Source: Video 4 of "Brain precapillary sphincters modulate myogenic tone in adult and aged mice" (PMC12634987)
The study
The authors image blood vessels of the somatosensory (whisker barrel) cortex in living, anaesthetised adult (15–30 weeks) and old (90–110 weeks) mice through an acute cranial window. They examine small-vessel function during blood-pressure surges and after laser ablation, and compare vessel layout between ages.

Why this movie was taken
It belongs to the vessel-layout part. Whole craniotomies (about 3 mm across) of an adult and an old NG2-DsRed mouse were filmed by wide-field fluorescence (4x air objective, mercury lamp, camera at 10 Hz) while FITC-dextran was injected into the blood. Green: FITC-dextran in blood plasma. Red in the overviews: NG2-DsRed, labelling pericytes and smooth muscle cells. In colour-coded maps, colour instead gives relative dye arrival time: red early, blue late. Title cards and text overlays separate the sections; the old-mouse epifluorescence overview has a 1000 µm scale bar. Playback speed is not stated.

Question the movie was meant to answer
When does the dye reach different surface vessels, and how does the layout of these vessels compare between an adult and an old mouse?

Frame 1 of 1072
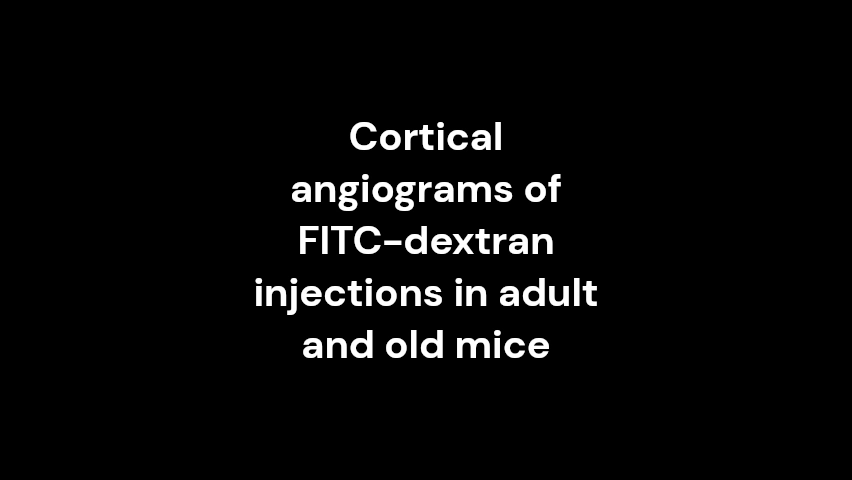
The system is the blood supply of mouse somatosensory cortex, seen at the brain surface. Pial arteries, wrapped in contractile smooth muscle, spread and interconnect over the cortex and send penetrating arterioles down into it. Other work shows that blood then crosses a capillary bed, where pericytes sit on the endothelium and precapillary sphincters can guard the first branches, before ascending venules return it to the pial veins. Arterial tone and branching therefore set how much blood each patch of cortex receives, and how much pressure reaches its fragile capillaries.

The experiment adds FITC-dextran to the plasma. Because an intact blood-brain barrier should hold this large sugar polymer inside the vessels, its front marks the passage of blood: arteries should fill first, then the capillary bed as a diffuse haze, and veins last. NG2-DsRed marks the mural cells and so helps tell arteries, with their dense muscle coat, from veins. Comparing an adult with an old mouse asks whether age alters this layout; with one animal of each shown, arrival times will also depend on the injection and the circulation through the heart.

No tissue is visible yet: the opening title only announces the angiograms, so the state of either circulation cannot be judged.

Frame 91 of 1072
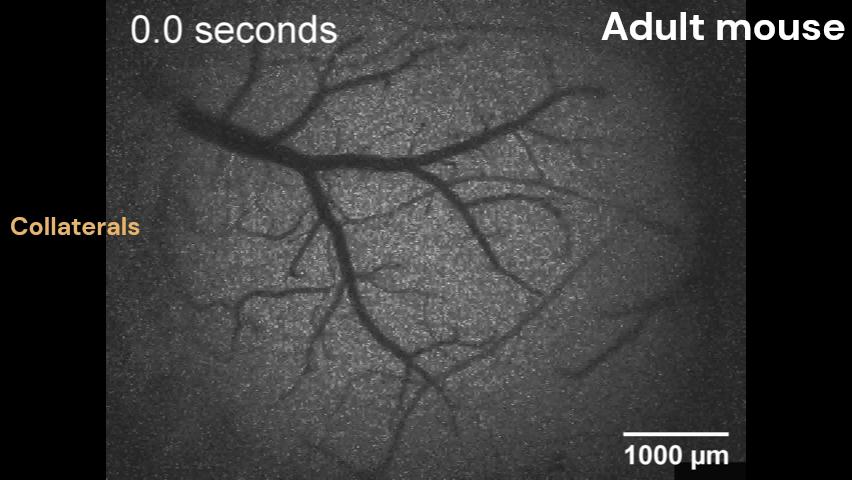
The adult cortex is shown at 0.0 seconds, before any visible FITC-dextran has reached it. Its surface vessels stand out only as dark shadows, probably because haemoglobin in the red cells absorbs light while the surrounding tissue gives weak autofluorescence. The contrast therefore reports how much blood each vessel holds, not its flow or wall type, and favours wide vessels.

The most conspicuous is a thick trunk that divides into tapering branches across the window. Its calibre and shape suggest a pial vein gathering blood from smaller tributaries, but a still image cannot give flow direction. If it is a vein, it should stay dark while arteries fill; if it is an artery, it should light up early.

The "Collaterals" label introduces artery-to-artery bridges, which in other work let neighbouring territories supply each other when one feeder fails. Several thin vessels cross between the larger branches, but which are arterial collaterals cannot yet be told.

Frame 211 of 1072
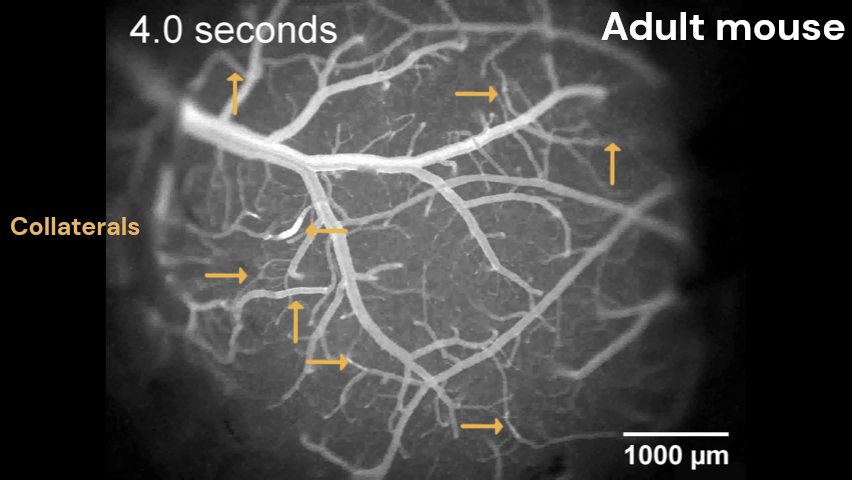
FITC-dextran crosses the adult cortex from artery to vein in about 1.5 seconds. By 0.6 s it fills the pial arteries while the thick trunk stays dark. The tissue between vessels then brightens as the bolus probably enters the microvessels, and by 2.0 s the trunk is filling, confirming that it is a vein. Its pale margins flank a darker core, as expected when laminar streams from early- and late-filling tributaries run side by side with little mixing. By 2.6 s the vein outshines the arteries, whose bolus is already washing out.

The marked collaterals link arterial branches. In one, between the central artery and its neighbour, unlabelled blood lingers between two filled ends. Dye then creeps across from the central artery, and the segment stays bright at 4.0 s after its feeders fade. Similar pressure at both ends probably leaves only a weak driving force, so this bridge carries little flow at rest, though it could serve as a reserve route.

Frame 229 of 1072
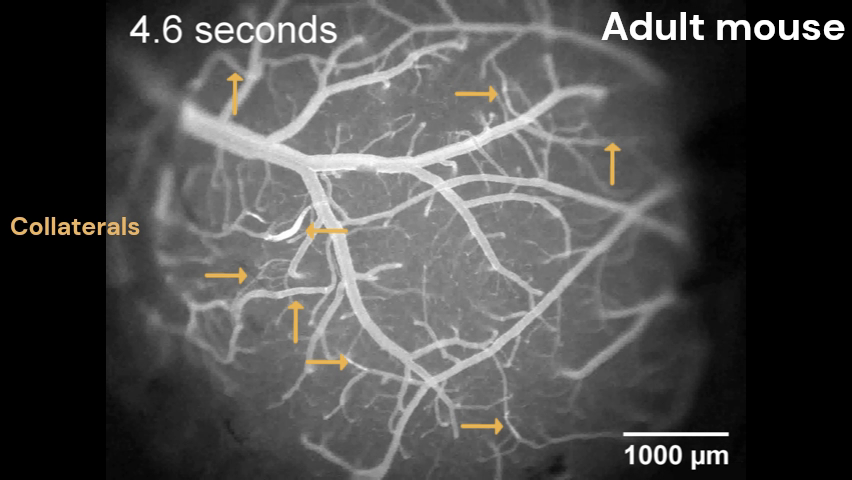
The concentrated FITC-dextran bolus is now leaving the adult's pial veins, and its plasma level is evening out across the circulation. Between 4.0 and 4.6 s the venous trunk loses its near-saturated brightness and becomes more uniform, so its signal moves closer to that of the arteries, as expected once all its tributaries carry similarly diluted plasma. Arteries and the tissue between them both look somewhat brighter, by a similar proportion, and even the dark margin outside the lit cortex lightens. The display has therefore probably been rescaled as the brightest veins dimmed, so a second pass of dye through the arteries is possible but cannot be read from this rise.

The collateral beside the central artery stays intensely bright through this washout, strengthening the case for very slow flow there. Short bright segments also persist at two other marked bridges farther along the arterial network, so sluggish exchange is probably not unique to one collateral. These bridges are open to plasma, but at rest they retain earlier, more concentrated dye while their feeders clear.

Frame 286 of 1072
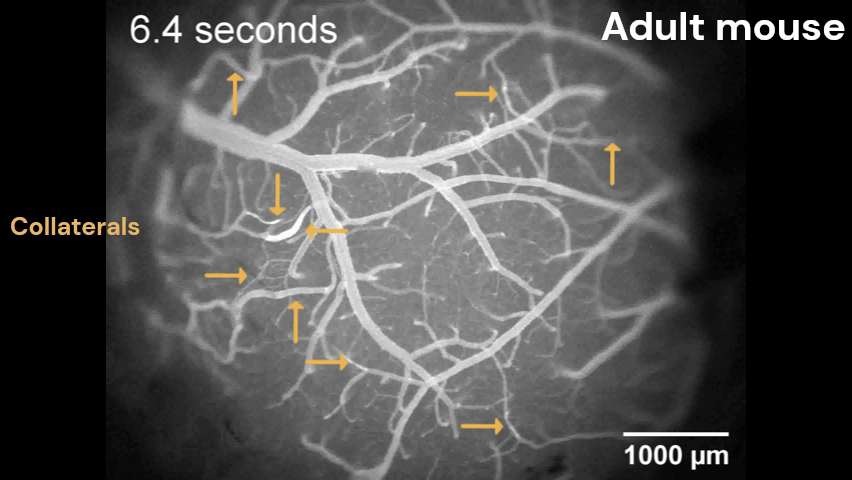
Most of the adult circulation has now nearly equilibrated with FITC-dextran: between 4.6 and 6.4 s the pial veins dim only slightly and stay close to the arteries in brightness, so signal no longer separates the two vessel types well. Only places with poor exchange still record the first pass.

The collateral beside the central artery is the clearest of these. Its wide segment remains near saturation, still holding concentrated early plasma. In the thinner bridge just next to it, newly marked during this interval, a bright stretch lengthens from the neighbouring branch's side toward the central artery, by about 0.15 mm in 1.8 s. Plasma there is creeping at roughly 0.1 mm/s rather than standing still, whereas pial arteries in other work carry blood at millimetres per second or more. The wide collateral filled from the opposite end, so one steady pressure difference between the two territories does not easily explain both. Small local differences at the junctions could, as could the slow to-and-fro flow described in unobstructed collaterals (PMC6695737).

The bright remnant in the lower of the two more distant bridges appears weaker, suggesting that it is slowly being flushed.

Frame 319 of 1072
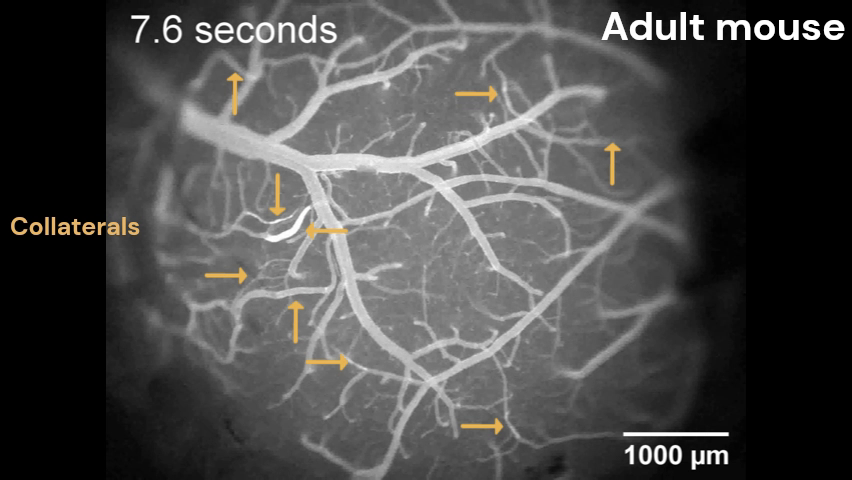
The adult circulation is now close to a steady mixture. Between 6.4 and 7.6 s, pial arteries, veins and the haze between them hold almost constant relative brightness, so recirculating plasma probably delivers about as much FITC-dextran as it removes. Vessel edges stay crisp with no spreading halo, which fits dextran retained by an intact barrier, although about a second of wide-field imaging would miss slow leakage.

The two neighbouring bridges are the exception. In the thin one the plasma front creeps on toward the central artery, by about another 0.12 mm, so its drift of roughly 0.1 mm/s continues. In the wide collateral the concentrated plasma is still not cleared, and its bright column now reaches slightly farther back toward the central artery, opposite to the direction in which it entered. A weak reversal of flow is a possible cause, since unobstructed collaterals are known to drift slowly either way (PMC6695737), but near-saturated signal makes this uncertain. The faint remnant in the lower bridge persists with little change.

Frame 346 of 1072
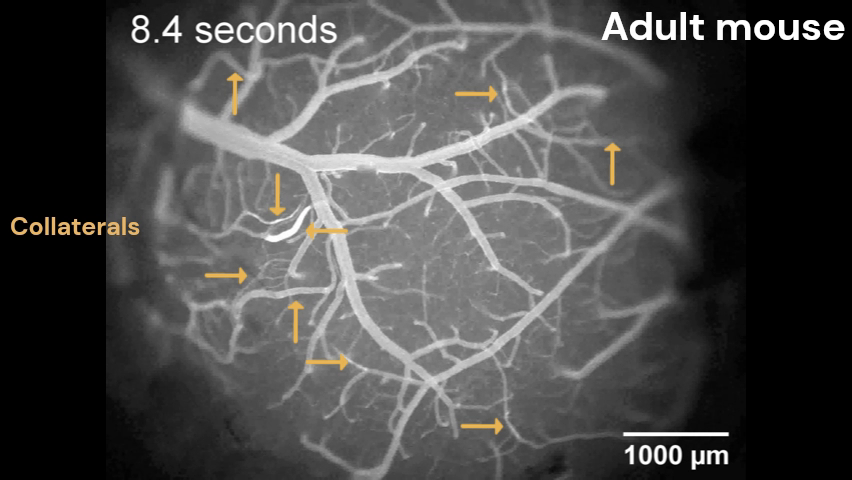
Most of the adult circulation did not visibly change between 7.6 and 8.4 s. Arteries, veins and the microvascular haze keep the same relative FITC-dextran signal, so inflow and outflow of labelled plasma are probably balanced and brightness no longer carries timing information. The pial vessels also hold their calibre, which gives no sign of a change in smooth-muscle tone large enough to redirect flow at this resolution.

The thin bridge still moves. Its bright front advances by nearly another 0.1 mm toward the central artery, at the same slow pace as before, replacing less concentrated plasma ahead of it. The wide collateral beside it stays uniformly near saturation with no front left to follow, several seconds after its feeding artery cleared; saturation could also hide gradual dilution. Nearly balanced pressures at the ends remain the likeliest cause of such slow exchange, although a local narrowing could also limit it. Whether these bridges would carry more flow if a feeder failed is not tested here.

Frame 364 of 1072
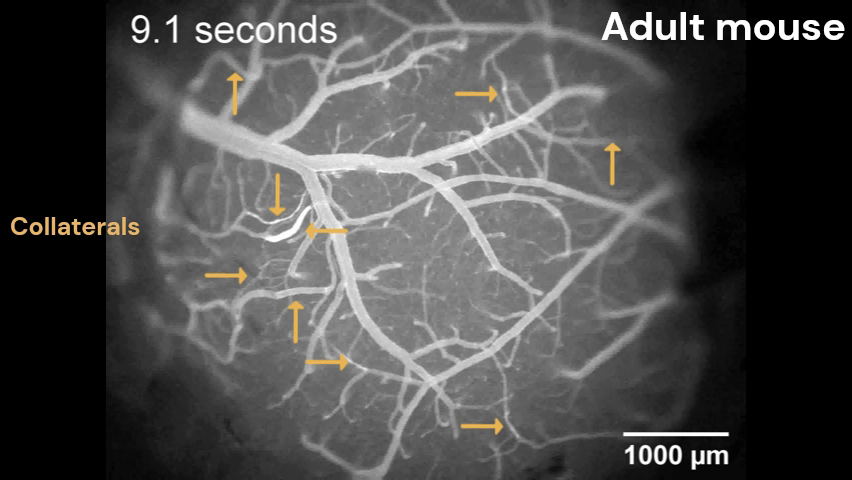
The wider adult circulation stays at a steady mixture from 8.4 to 9.1 s. Arteries, veins and microvascular haze change by no more than frame-to-frame flicker, and no vessel visibly dilates or constricts, so the wider network offers no new timing information.

What the wait adds is a tighter limit on exchange through the collateral beside the central artery. Its bright segment, roughly half a millimetre long by the scale bar, has held first-pass plasma since at least 4.0 s, while its feeders cleared. Net flow through it is therefore probably below about 0.1 mm/s, although plasma could still rock back and forth with each pulse without being replaced. The thin bridge next to it is slow but not stagnant: its bright front gains nearly another 0.1 mm and is approaching the end nearest the central artery. Plasma this slow delivers little to the cortex beneath at rest, which fits reserve connections between two separately fed arterial territories.

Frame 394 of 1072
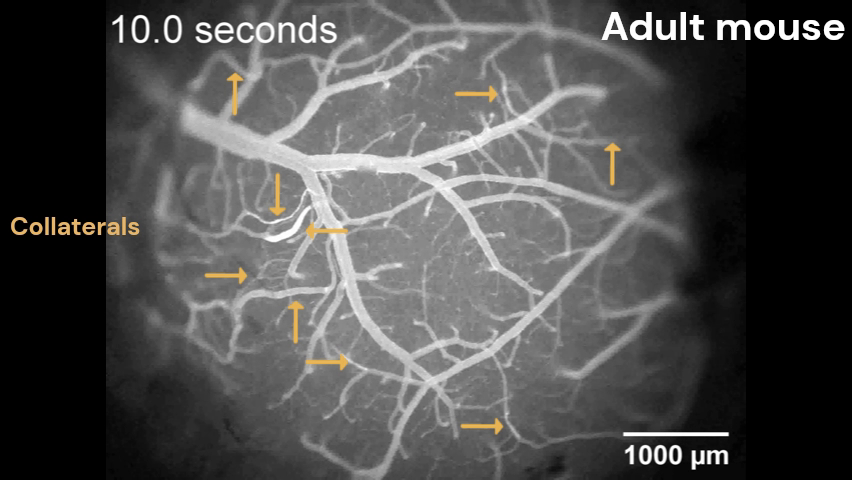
The adult circulation at large remains a steady mixture from 9.1 to 10.0 s: arteries, veins and microvascular haze keep their relative FITC-dextran signal, and no vessel visibly changes calibre. Microvessels between the pial branches stay sharply outlined with no growing haze, so there is still no sign of dextran crossing the endothelium, though this is a short window for detecting a leak.

The thin bridge completes its filling. Its bright front reaches the end nearest the central artery, so labelled plasma has now crept its whole visible length, about 0.6 mm, most of it since 4.0 s at close to 0.1 mm/s. The wide collateral still holds bright first-pass plasma about six seconds after its feeders cleared, so even pulsatile mixing has not replaced it. This supports nearly balanced pressures at its ends, though a local narrowing remains possible.

One caution on these distances and speeds: by the scale bar the visible cortex spans about 5 mm, whereas the craniotomy is described as about 3 mm, so the values may be overestimated.

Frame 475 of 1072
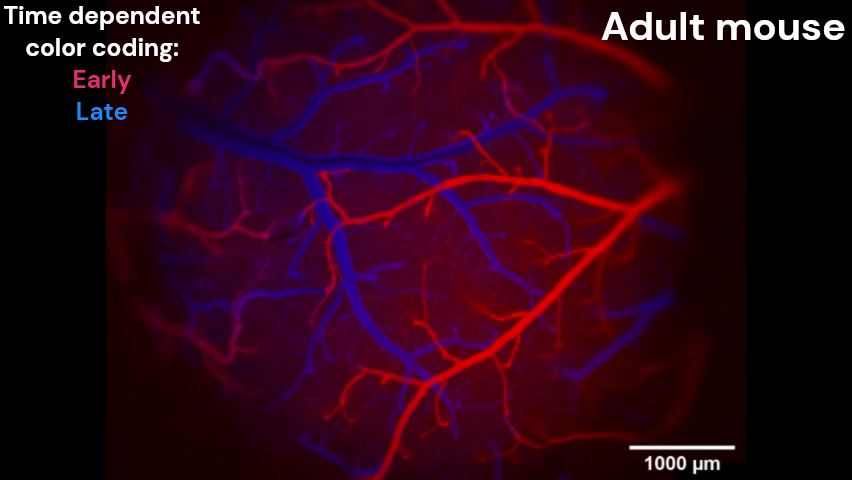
The adult's recording is now collapsed into a map of relative FITC-dextran arrival, so no new blood movement is shown, but the filling order is explicit. The thick arteries and their branches fill early and the converging veins late, with intermediate tissue haze between them, as expected if capillaries lie in the path. The venous trunk's core is coded differently from its margins, in keeping with the unmixed laminar streams seen earlier.

The arterial tree itself is not synchronous. The branches beyond the central artery fill slightly later, probably because their feeding route is longer or comes from a different parent artery. The slow collateral lies where these territories meet. Its arrival time grows from the central artery's side to a late, dark segment beside the neighbour's early-filled end, supporting entry from the central artery. Another marked bridge is also late between earlier ends. Late arrival therefore cannot by itself identify a vein: it can also mark an arterial bridge with little net flow.

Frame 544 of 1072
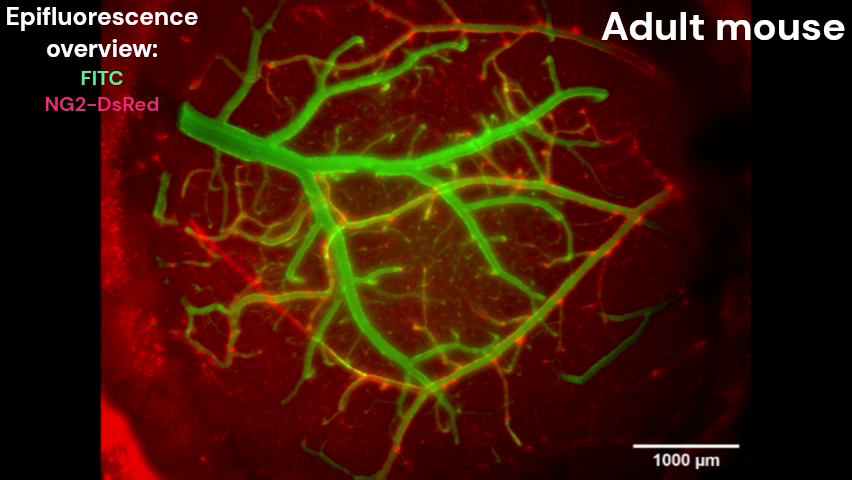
The adult's vessel walls now support the artery–vein map drawn from flow. NG2-DsRed outlines the early-filling arteries, as expected from a dense smooth-muscle coat, while FITC-dextran dominates the trunk and its tributaries, whose mural cells give little signal. This is a structural overview, so it adds no arrival times.

It resolves the late-filling bridges: the collateral beside the central artery, its thin parallel neighbour and the lower bridge all have DsRed-lined edges. They are therefore muscular arterial connections, despite vein-like timing. All are open to plasma, and the once near-saturated collateral no longer stands out from its feeders, so its first-pass plasma has probably been exchanged, although different image scaling could contribute.

Scattered DsRed spots between vessels may be pericytes or NG2-positive glia, which this magnification cannot separate. A straight DsRed-positive line near the bridges carries no visible dye along most of its length; it may be an overlying fibre or an unperfused vessel.

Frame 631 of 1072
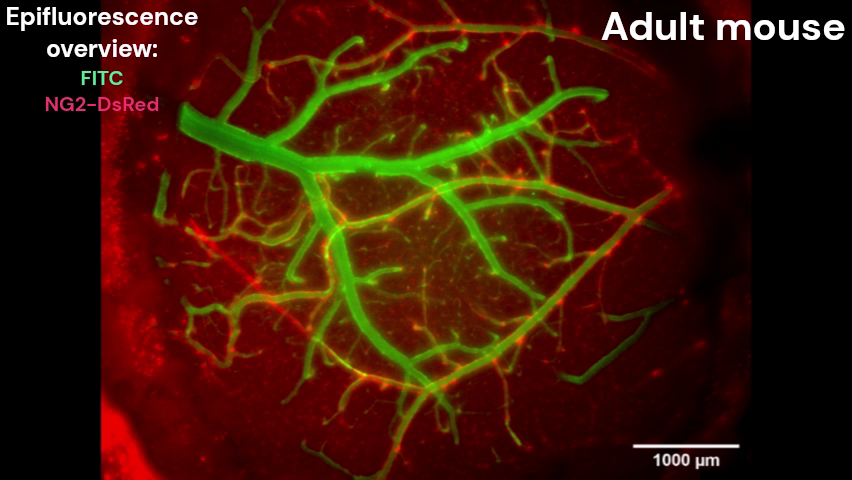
The adult's vessels did not visibly change: plasma signal, mural-cell signal and calibre are identical throughout, because this is a held overview image. It therefore says nothing about whether flow or vessel tone stayed steady.

The held view does show how the mural coat is distributed. NG2-DsRed lines the arteries unevenly, with brighter spots where several side branches leave the large artery along the far edge of the territory. Smooth muscle is probably denser there, or overlaps in projection where a branch turns down into the cortex. Muscle at such origins could regulate each branch's share of flow, but contraction is not shown. These are pial branch points, not the precapillary sphincters known from deeper arterioles, which this magnification cannot resolve.

Several DsRed-poor venous tributaries end bluntly, probably where ascending venules reach the surface and join the pial drainage.

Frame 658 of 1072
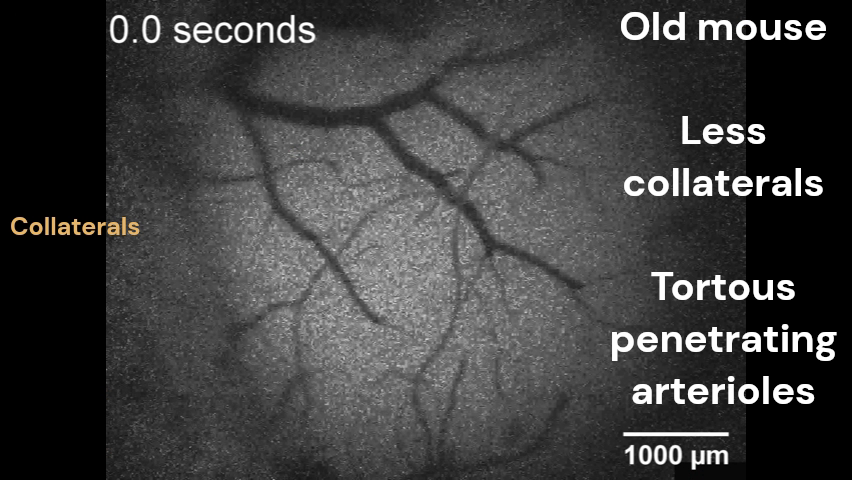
The old mouse's cortex is now shown at 0.0 seconds, before any visible FITC-dextran has reached it, so its vessels again appear only through their absorbing blood. A thick, dark trunk with several tapering branches is probably the draining vein. Paler, narrower vessels cross these branches along gently curving courses and are probably arteries. The dye's filling order should test both identities.

The authors' captions state that this animal has fewer collaterals and tortuous penetrating arterioles, but neither can be confirmed yet. Undyed thin bridges are easily missed, and penetrating arterioles dive away from the viewer, so wide-field imaging shows their bends poorly. In other mouse studies, ageing does prune pial collaterals and make the survivors more tortuous, possibly through failing endothelial nitric oxide signalling. Fewer bridges would leave each territory more dependent on its own feeder. However, collateral number also varies between individuals and strains, so one animal per age cannot establish an age effect.

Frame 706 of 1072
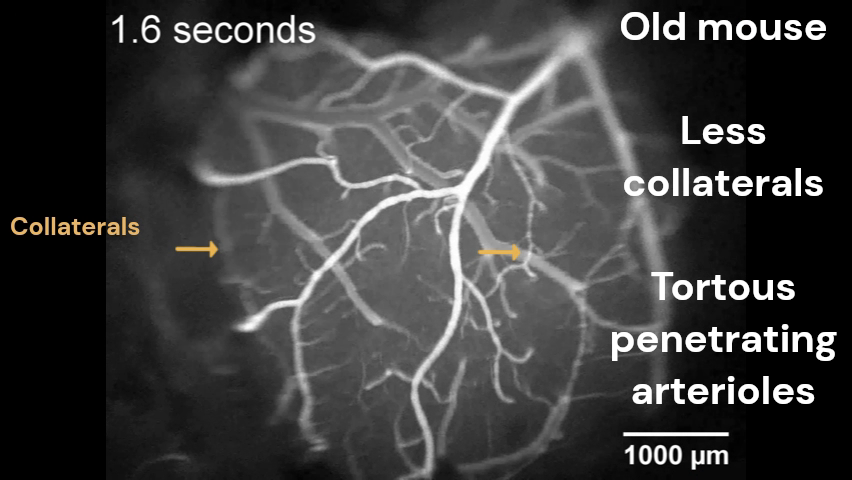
The old mouse's cortex passes FITC-dextran from artery to vein in roughly a second. By 0.2 s, dye fills a large artery and its divisions, while the dark trunk stays unlabelled until its tributaries and its own margins begin to brighten at about 1.2 s. The trunk follows by 1.6 s, confirming both proposed identities. The bright venous margins around a darker core again fit poorly mixed laminar streams. This transit is not clearly slower than the adult's, although injection and cardiac output could mask or mimic an age effect.

The marked inner bridge fills from both ends: at 0.5 s a short gap remains where it crosses the dark venous tributary, and the two dye columns have met by about 0.8 s. Similar pressures probably meet there, since both ends appear to be fed by the same large artery. The other marked bridge, at the edge of the territory, brightens only faintly. From about 0.4 to 1.0 s a thin artery also fills from a second artery at the far edge, passing the blunt tip of a trunk tributary before that vein carries dye.

Early-filling side branches end in short hooks and curls, consistent with tortuous arterioles turning into the cortex, though their deeper course remains unseen.

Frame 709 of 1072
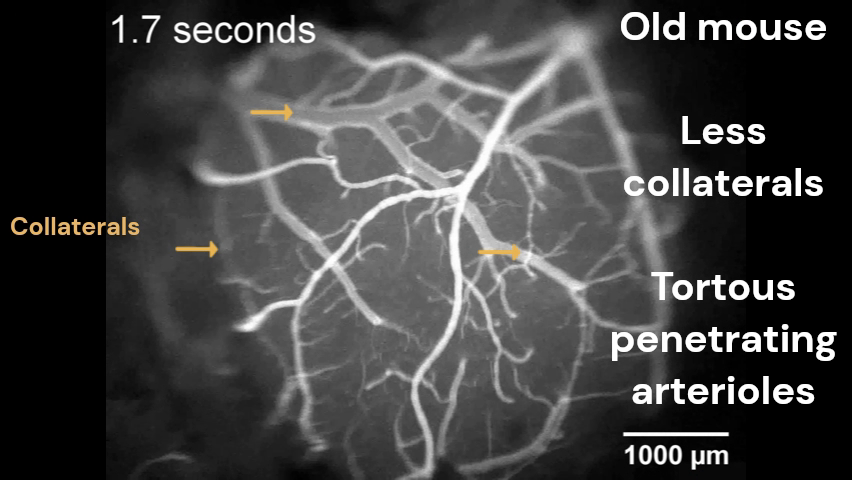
The old mouse's veins are now taking over from the arteries as the vessels where FITC-dextran is still rising. In the 0.1 s to 1.7 s, the trunk and its tributaries brighten clearly while the arteries stay near saturation, so any early arterial washout would be hidden. The long tributary passing beneath the central artery was brighter near that crossing than near the trunk. It now lights up further toward the trunk, showing dye advancing into the confluence. The trunk's core is filling too, so its contrast with the margins shrinks, as expected once slower or more distant tributaries begin to deliver labelled plasma.

A newly added arrow points at the trunk, but its late filling and width still fit a vein, not a collateral, and no separate early-filling bridge is visible there. The coiled vessel that meets the trunk beside an arterial bend began to fill only at about 1.0 to 1.2 s, well after that artery, so it is probably a small venule. The bright stream along the trunk's edge continues from its mouth, which supports unmixed laminar inflow.

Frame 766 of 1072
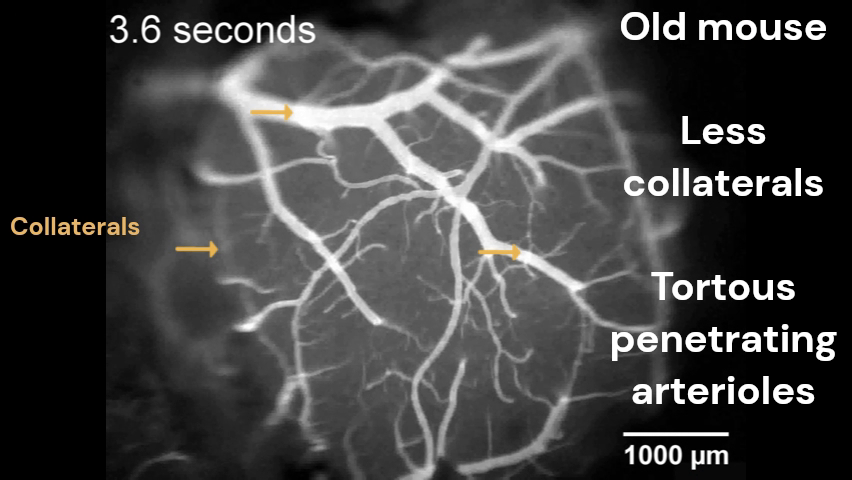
The old mouse's FITC-dextran bolus moves from the arterial into the venous side, completing its first pass. From 1.7 to about 3.0 s the arteries stay bright while the venous trunk and tributaries keep rising. The trunk's darker core fills in, as expected once slower tributaries also deliver labelled plasma. By 3.6 s the veins are near saturation and clearly outshine the arteries, which are now dimming.

Arterial washout is not uniform. The large feeder and its first divisions dim, while the far end of the side branch crossing the long tributary stays bright. The bolus tail has probably not yet cleared that end, although a second supply is possible.

The inner bridge dims without the lasting bright plug seen in the adult's collateral, so it probably exchanges plasma more readily. Dye persists longer in these arteries than in the adult's, but a slower injection or lower cardiac output could explain that as easily as age.

